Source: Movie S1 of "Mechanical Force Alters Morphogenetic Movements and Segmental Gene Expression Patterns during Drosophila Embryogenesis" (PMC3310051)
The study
The authors film living Drosophila melanogaster embryos and disturb them mechanically, either by laser ablation of a small group of cells or by pulling on injected magnetic beads with an electromagnet. They ask how tissue movements, nuclear shape and the expression of a segment gene (engrailed) relate to one another.

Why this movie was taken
It is part of the basic description of development, presented before the perturbation experiments; no ablation or force is mentioned for it. One live embryo is filmed by confocal fluorescence microscopy from its dorsal side. Nuclei are labelled with H2B-EGFP, a fluorescent core histone, shown in grey. The matching still figure uses maximum-intensity projections. There is a single panel. The printed clock is in minutes, from 0' (cellular blastoderm stage in the matching figure) to 848', over 69 frames, so about 12.5 min apart if evenly spaced. The white scale bar is probably 100 µm, as in the matching figure; the movie caption does not say. The caption does not say which end is anterior.

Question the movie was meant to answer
How do the cells, followed by their nuclei, move across the dorsal side of the embryo over time?

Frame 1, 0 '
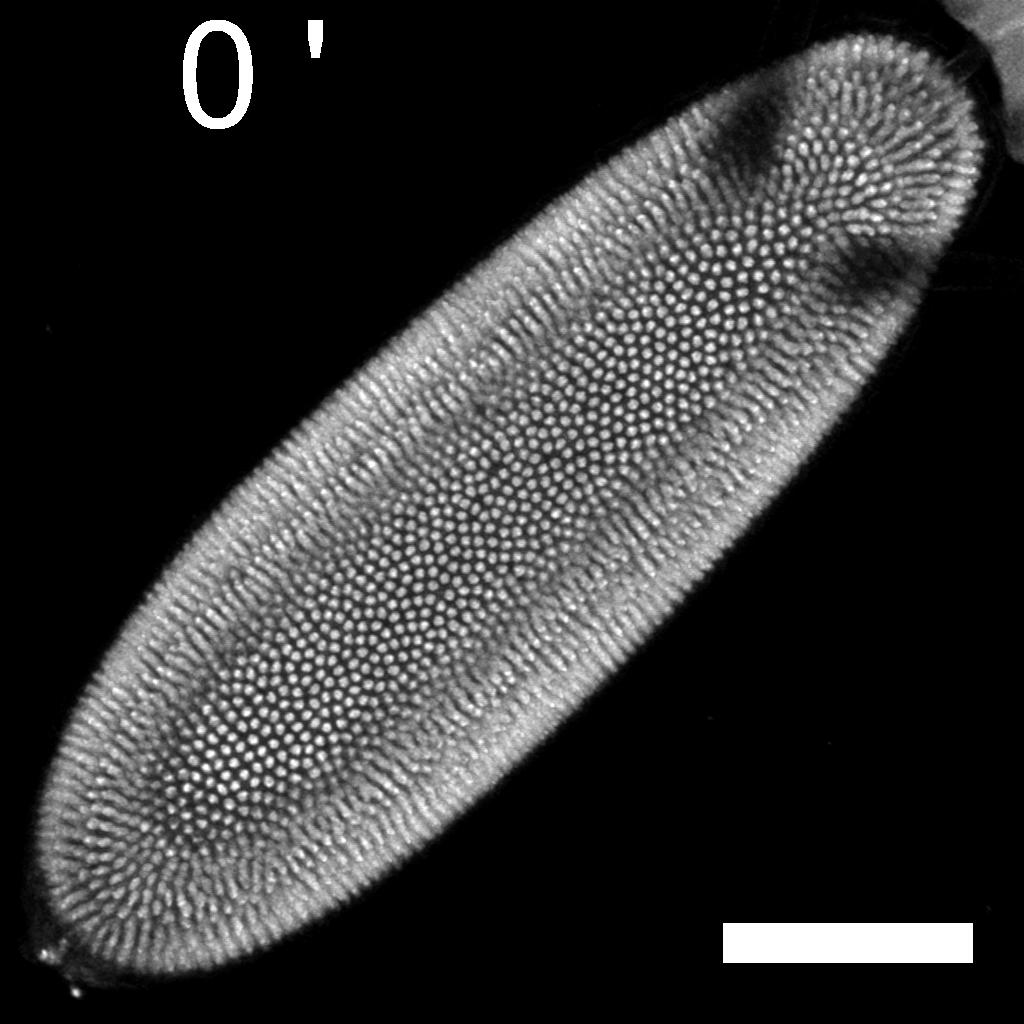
The embryo is a fly blastoderm at the end of its syncytial phase: one sheet of about 6,000 nuclei around a central yolk. In Drosophila at this stage, interphase 14, membranes grow inward between nuclei to form columnar cells, zygotic genes take over, and dorsal-ventral and head-tail patterning assign fates. Gastrulation follows. The germ band normally extends around the posterior end onto the dorsal side, then retracts; the thin amnioserosa then covers the back until the lateral epidermis closes over it. H2B-EGFP sits on chromatin, so each nucleus serves as a marker of its cell, though membranes are unseen. The movie follows these unperturbed movements as the reference for later mechanical experiments.

At present the sheet is continuous and nearly uniform. Dorsal nuclei appear as evenly spaced round dots because they are viewed end-on, while those on the flanks and poles look like radial rods, showing that nuclei are elongated along the apical-basal axis. No mitotic figures, furrows or displaced cells are evident, consistent with cellularization before gastrulation. Paired dark patches near one end are probably shadows of the dorsal appendages of the eggshell, which would make that end anterior; the direction of later tissue flow can test this.

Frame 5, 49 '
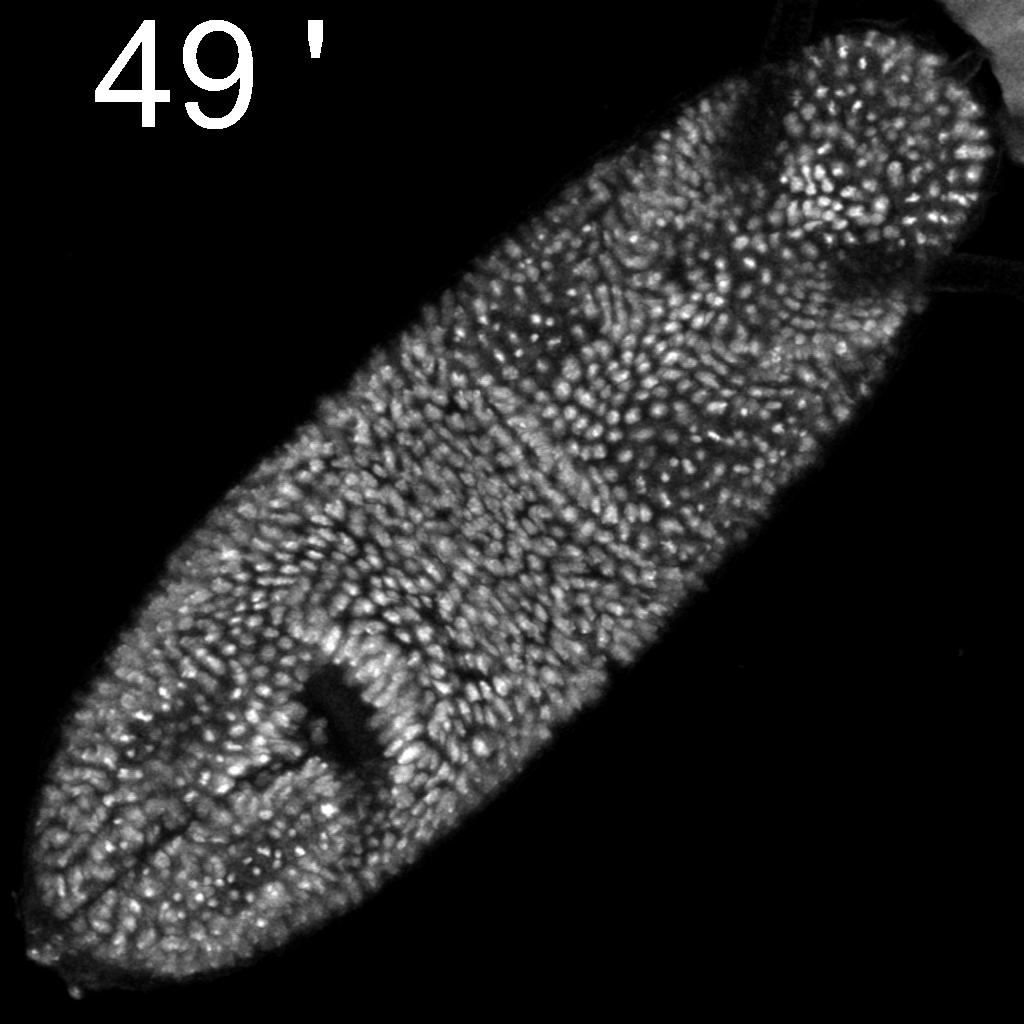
The embryo has gastrulated, and its germ band is now extending forward over the back. Little moved for the first 12 min. By 24 min, cells on both flanks had begun folding inward as the cephalic furrow, which deepened toward the dorsal midline by 37 min, when a shallow cup also sank in at the posterior pole. The fastest change came in the last 12 min: the cup's front rim moved forward by about a sixth of the embryo's length and now bounds an open posterior midgut pocket, with the germ band's midline groove trailing behind it. This flow confirms that the end with the dorsal appendages is anterior. In other work, apical constriction forms the pocket and its invagination pulls on the germ band (PMC4636290), adding to myosin-driven intercalation; neither is resolved here.

Nuclei of the mid-dorsal trunk were already jumbled by 37', while those nearer the still-posterior cup kept their order, so pushing by the pocket cannot be the only cause. In other work, amnioserosa precursors here turn their long axes into the plane of the sheet and pass through dorsal folds (PMC11234378).

Paired patches in the head and germ band contain small, bright, condensed chromatin, some bar-shaped like metaphase plates. These are probably cycle-14 mitotic domains, timed by local *string* (Cdc25) expression.

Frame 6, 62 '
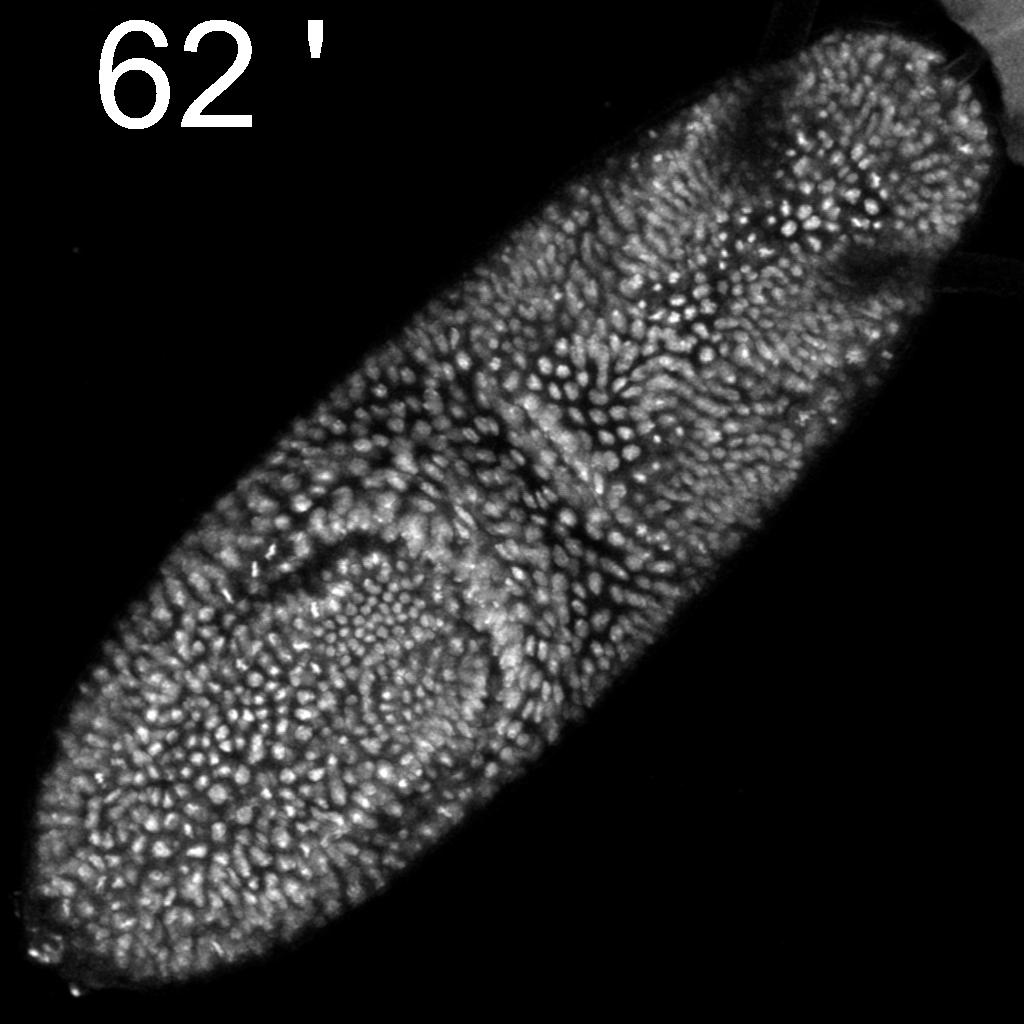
The germ band is still driving forward over the back, its front advancing by roughly a tenth of the embryo's length in 13 min, less than the sixth it covered in the step before. The open posterior midgut pocket has shrunk to a crescent-shaped cleft under a curved fold that bounds the advancing tissue, and the trailing midline groove is gone; the pocket has probably moved inside while the groove's sides have met.

Ahead of it, the crowded dorsal nuclei have become larger in outline and more widely spaced even though their territory has shortened. These cells are probably spreading sideways as amnioserosa precursors: in other work, such cells actively turn from columnar to flat (PMC11234378), so compression alone does not explain their behaviour.

The earlier paired patches of condensed chromatin have largely given way to interphase nuclei, while new metaphase-like bars appear along the germ band's flank and along the dorsal midline of the head. This shift supports locally timed mitotic domains. Small, tightly packed nuclei near the germ band's front may be recent daughters, or tall cells of the hindgut primordium.

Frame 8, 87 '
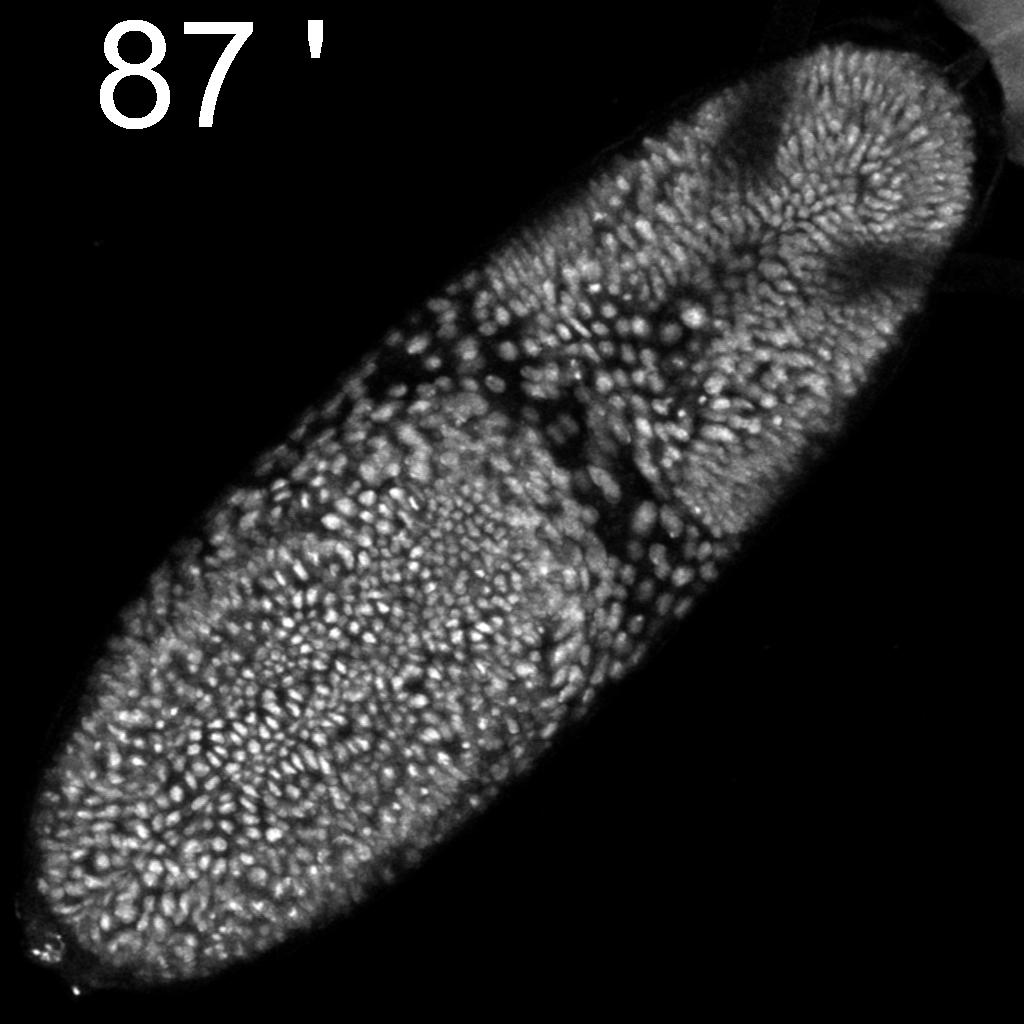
The germ band is still extending but slowing: its front covers a little under a tenth of the embryo's length in 25 min, about half its previous rate, with most of that advance in the first half. In other work, extension likewise passes from a fast to a slow phase as intercalation wanes. The curved fold around its front has largely flattened. Blurred, overlapping nuclei there may mean that a thin layer overlies the tip, since a projection merges depths.

The cells between germ band and head now have large, sparse nuclei in a narrow strip widening onto both flanks. This strengthens the case for amnioserosa precursors flattening and spreading sideways, though some may also have slid under or over neighbours.

Condensed chromatin along the dorsal head has given way to interphase nuclei. Scattered mitotic-like bars appeared across the germ band midway, then became rarer, leaving many small, crowded nuclei, probably recent daughters. These divisions likely add cells without much further advance.

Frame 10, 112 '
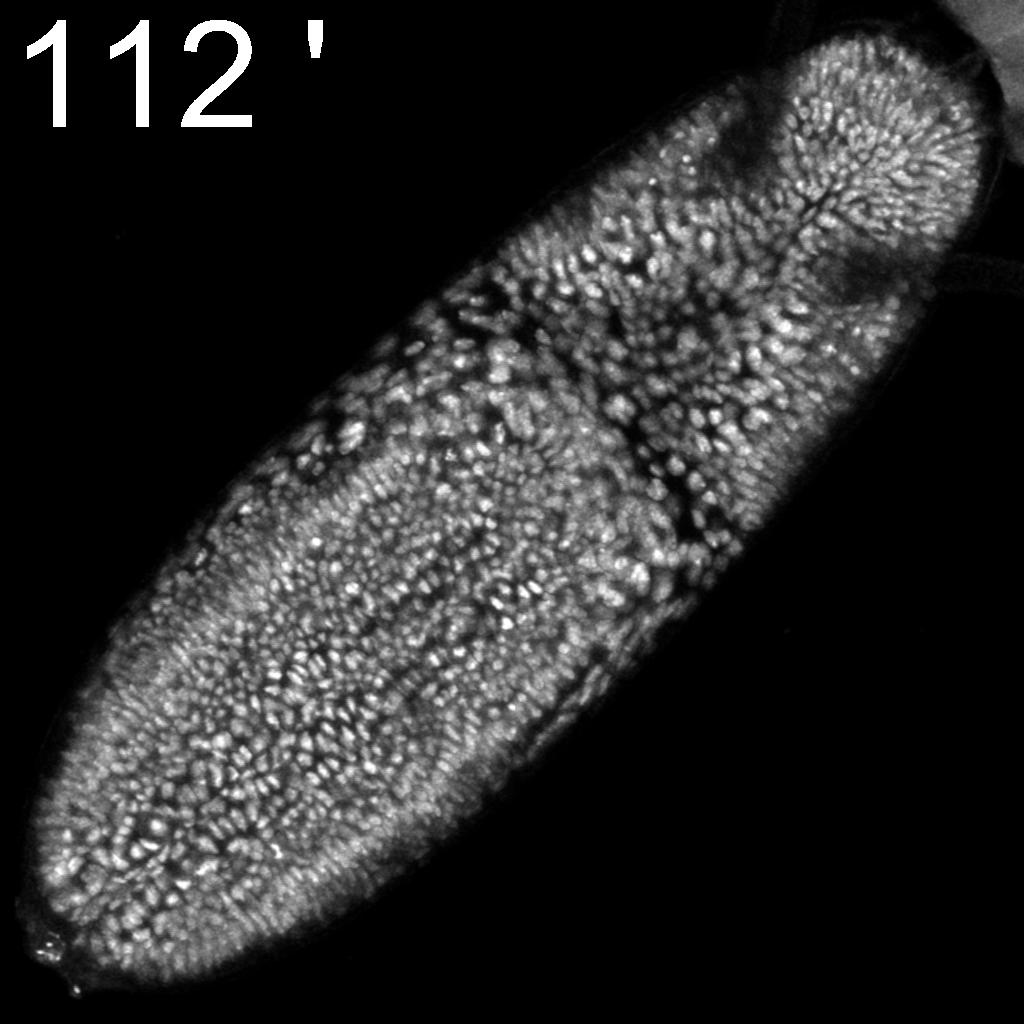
The germ band is approaching full extension. Its front gains only about a twentieth of the embryo's length in 25 min, slower again than before, and is closing on the head. The sparse nuclei between them now occupy a thinner strip, while elongated nuclei line the germ band's flanks. This fits amnioserosa cells elongating and being displaced sideways around the band; in other work they elongate by their own microtubules, and the germ band mainly sets their alignment (PMC11234378). The projection could hide some lying over the band's tip.

Midway, scattered compact, bright, bar-like chromatin appeared across the germ band, then became less common, suggesting another locally timed round of division. The band's lateral nuclei now form ordered rows of closely packed rods, probably columnar ectoderm seen partly side-on. Nearer the middle, faint lengthwise grooves run between nuclei. In other work, neuroblasts begin leaving the ectoderm around this stage, but no delaminating cells can be identified here.

In the head, a midline cleft sharpens behind a more distinct anterior lobe, probably the emerging clypeolabrum; head morphogenesis is continuing as trunk extension slows.

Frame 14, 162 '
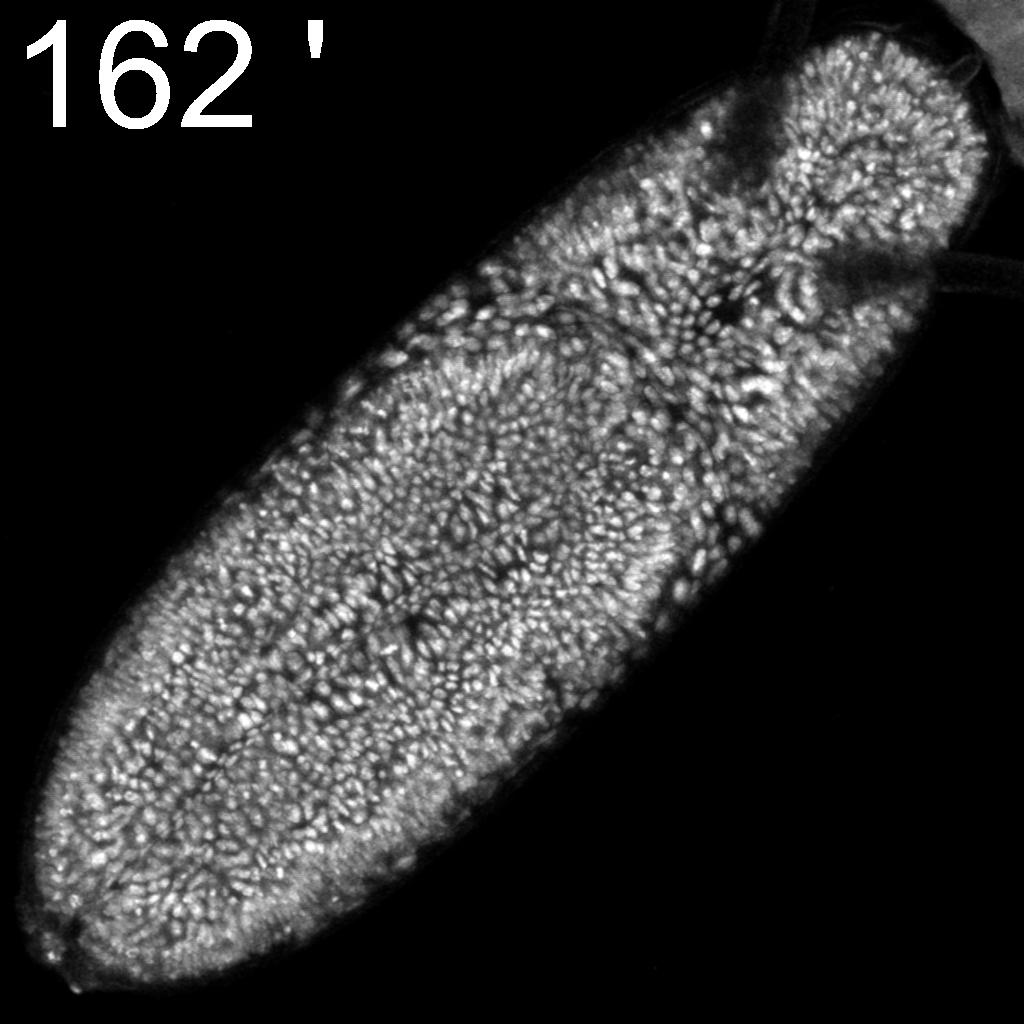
The germ band is creeping toward full extension. Tissue near its front advances by about 6% of the embryo's length in 50 min, slowing from roughly 1.7% to 1% per 12 min but not yet stopping. In other work, extension ends as intercalation dies away and is followed by a pause before retraction. This gradual slowing fits that, and no backward movement is seen.

Amnioserosa precursors now form a narrow collar of large nuclei around the band's front and flanks, many elongated parallel to its edge. In other work, these spindle-shaped cells elongate by themselves and are squeezed, not stretched, between germ band and eggshell, which aligns them (PMC11234378); the collar's position fits such confinement. The blurred, overlapping nuclei at the band's tip have given way to small, packed ones, so any overlying cells have probably thinned or shifted.

The larger nuclei along the band's midline become smaller and more crowded by 162', consistent with ectodermal divisions, although few clear mitotic figures are caught. The lengthwise midline groove fades too. In the dorsal head, a nucleus-poor gap opens behind the anterior lobe with curved rows of nuclei on one side, probably local folding or thinning.

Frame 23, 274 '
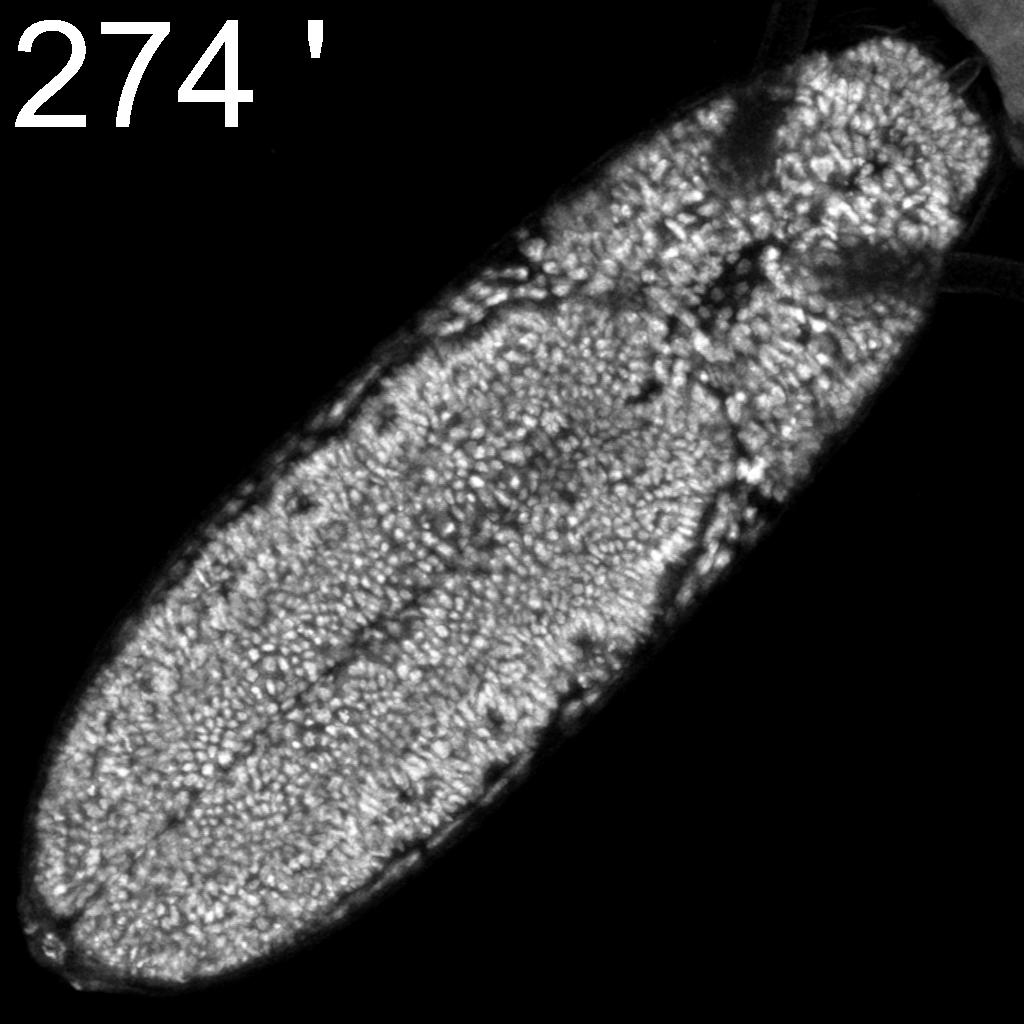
The germ band's tail end reaches full extension while the trunk behind it already begins to slide back, and the ectoderm has turned from elongating to building segmental structures. The front gains another 2% of the embryo's length or so by 199' and then holds. From about 212', tissue nearer the posterior pole moves posteriorly, about 0.5% per 12 min in mid-trunk and 1% or more close to the pole, so the tail part of the band must lengthen. In other work, lateral amnioserosa pulls on the crook of the band around the pole (PMC9574642), which could start movement there first.

From about 212', small nucleus-poor pits appear along both flanks. They show up one after another toward the tail at regular spacing, two or three visible at a time, while those nearer the pole fade. Their position and spacing fit tracheal pits, where in other work placode cells constrict apically and sink inward. Nuclei across the band become smaller and more crowded, consistent with further divisions. A narrow ventral-midline furrow sharpens between them. A notch on that line near the front is probably the proctodeal opening.

Amnioserosa nuclei now form thin, elongated rows beside the flanks, with a clearer cleft marking the ectoderm's edge. The dorsal head gap lengthens into a cleft with a few visible nuclei, perhaps deeper or flattened cells. Persistent bright clumps at the head–band boundary could be dying cells, but this marker alone cannot show it.

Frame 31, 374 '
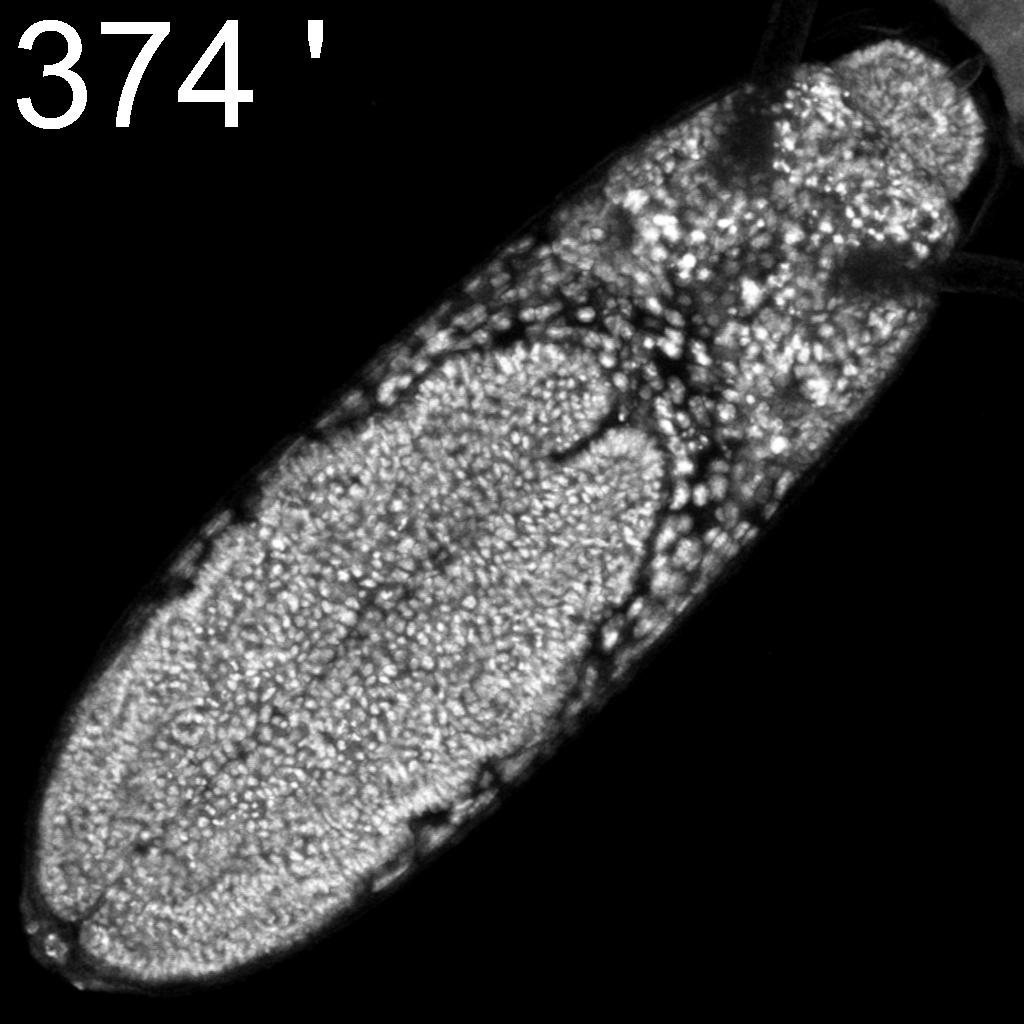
The germ band's tail end has begun to retract, joining the trunk tissue that was already sliding back. The tip tissue starts drawing toward the posterior at about 299–311', at 0.5–1% of the embryo's length per 12 min, and speeds up to nearly 3% by 374'; the notch in it has moved back by about 8%. The tip becomes two rounded lobes around this deepening midline notch, supporting it as the proctodeal opening.

Amnioserosa cells take over the vacated back, first filling the line between band and head by about 324–336': their thin rows of elongated nuclei become a broad arc of rounder, spaced nuclei. In other work, amnioserosa folded over the tail contacts it in an integrin- and laminin-dependent way, lateral amnioserosa pulls on the band's crook, and both aid retraction (PMC9574642), while germ band cells also change shape. Nuclei cannot separate these forces.

The flank pits fade by about 336', consistent with tracheal cells having sunk in and their openings narrowed. In the head, the clypeolabrum sharpens while small, intense chromatin specks multiply from about 311'. These strengthen the case for dying cells, perhaps with debris inside macrophages, rather than mitosis alone.

